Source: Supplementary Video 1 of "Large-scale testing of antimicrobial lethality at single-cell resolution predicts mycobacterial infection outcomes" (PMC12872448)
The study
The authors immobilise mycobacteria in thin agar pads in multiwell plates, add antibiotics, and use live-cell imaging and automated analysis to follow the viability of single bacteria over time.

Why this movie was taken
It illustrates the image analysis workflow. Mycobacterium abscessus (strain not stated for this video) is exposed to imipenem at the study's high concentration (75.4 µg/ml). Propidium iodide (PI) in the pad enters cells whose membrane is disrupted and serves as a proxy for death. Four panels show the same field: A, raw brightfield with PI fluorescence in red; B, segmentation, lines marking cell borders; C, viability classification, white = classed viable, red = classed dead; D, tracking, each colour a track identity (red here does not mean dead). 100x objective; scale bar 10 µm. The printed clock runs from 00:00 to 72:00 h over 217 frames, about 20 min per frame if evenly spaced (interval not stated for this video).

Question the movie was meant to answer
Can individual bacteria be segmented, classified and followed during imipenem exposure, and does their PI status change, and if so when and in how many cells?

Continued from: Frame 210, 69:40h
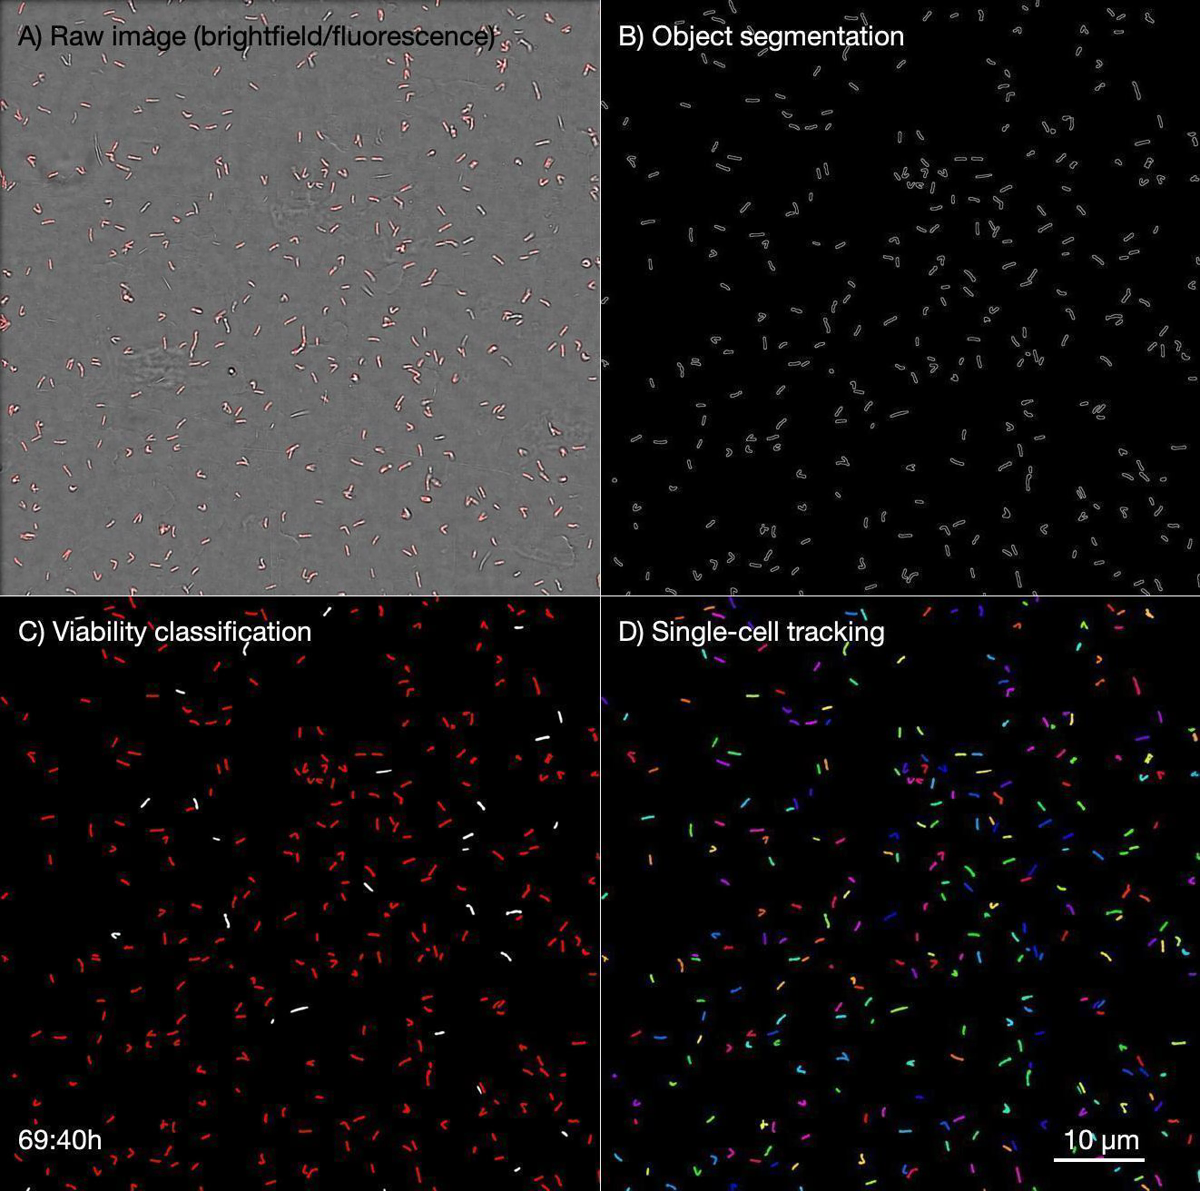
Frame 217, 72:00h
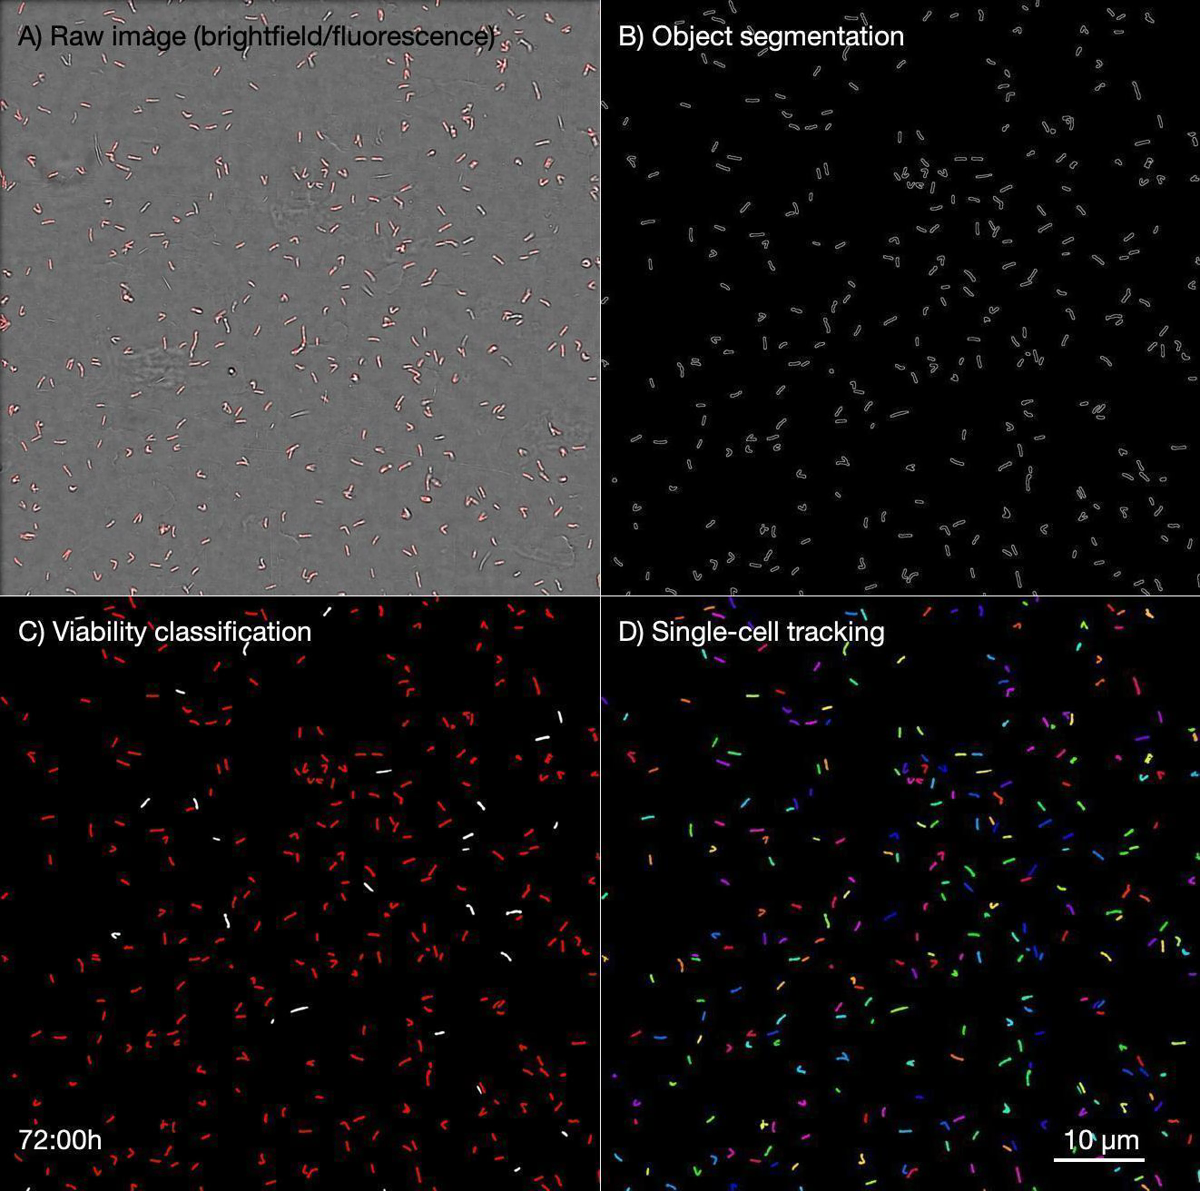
The last survivors nearly all keep their membranes intact to the end of the movie: of about 26 classified cells still excluding PI, one small rod near the top right turns PI-positive after 71:00 h. At the rate of the previous nine hours, about three would have been expected, so the late quickening is not clearly continued, though so few events cannot settle it. The lone survivor beside the early-dying patch is among those still intact. One tracked object near the right edge looks larger, but this is a change in outlining of cells already in place, not growth.

Over 72 hours, about nine-tenths of the classified cells lost membrane integrity, fastest between about two and four hours and then over days. Most cells lengthened by about a fifth and some snapped into V shapes in the first hours before growth stopped. The straight rods that still exclude PI had lengthened much less by 04:00 h, by about 2% against about 18% in those that were still intact then but died later. Low wall growth at the start may therefore have spared them, though fading imipenem and pad stress remain unseparated. Dead cells kept their outlines. Whether the survivors are tolerant or merely dying slowly would need drug removal and regrowth to tell.

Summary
*M. abscessus* contains its turgor with cross-linked peptidoglycan, and imipenem is known to bind both classes of transpeptidase that make those links (PMC11823594). Continued wall cutting should then weaken growing cells until the membrane leaks, which PI reports; the movie shows only the leak.

The cells first go on growing. In about five hours straight rods lengthen by roughly a fifth, and some forty snap into V or hook shapes, mostly between 01:00 and 03:00, before growth stops in most cells. A few keep elongating without separating; the clearest triples its length before PI enters at about 18:00.

At 00:00 h nearly all cells exclude PI. Dead calls rise to about 30 by 02:40, 75 by 04:20 and 105 by 07:40, over a third of those classified. About half are dead near 13:40. Losses then become scattered and uneven, with roughly 25 cells still PI-negative at 72:00, so about nine-tenths are classed dead. Dead cells stay in place with their outlines, so permeabilisation occurs without obvious lysis.

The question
The movie answers this clearly for the workflow and partly for the biology. Most separate rods are outlined, classified and followed from 00:00 to 72:00, helped by their immobility, and nearly all change class only once. Clumps and some large or odd-shaped cells, including the filaments, are left out, outlines occasionally change, and one object flips repeatedly between classes where two rods lie side by side. PI status clearly changes: about 2% at 00:00, over a third by 07:40, about two-thirds by 29:20, about seven-tenths by 38:20, about three-quarters by 45:20, about nine-tenths at 72:00. Without an untreated control, imipenem's share of the deaths is unproven.

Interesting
1. Early growth appears linked to later death. Rods still PI-negative at 72:00 had barely lengthened by 04:00 (about 2%, against about 18% in those that were intact then but died later). In the early-dying patch several rods snap and then admit PI within about two hours. Across the field, rods that snapped by 02:40 tended to die sooner (12 of 25 PI-positive by 07:40, against 52 of 186 unsnapped), a suggestive difference only. Confidence is moderate for the pattern, low for the cause. Test: measure growth before drug, label new wall with fluorescent D-amino acids, and relate both to time of PI entry.

2. In filaments, PI enters one part or the two ends first. Internal septa, left by divisions that failed to separate, probably make compartments that fail separately. Imipenem is known to make this species filament (PMC11823594). Confidence is high for the elongation, low for the septa. Test: add a membrane dye.

3. About 25 cells remain PI-negative at 72:00. They could be tolerant, slowly dying, or dead without leaking. In the companion washout movie, after 24 hours at a lower imipenem concentration, some PI-negative cells grow into microcolonies while others stay single, so PI exclusion can mean either. Confidence that most exclude PI is high; that these are alive, low. Test: remove imipenem here and follow regrowth.

4. Losses slow after about four hours but continue for days, with an uncertain rise after 38:20. This could reflect cell differences, imipenem breakdown or pad stress. Confidence is high for early slowing, low for the late rise. Test: replenish drug, measure its activity, and run untreated pads and replicate fields.

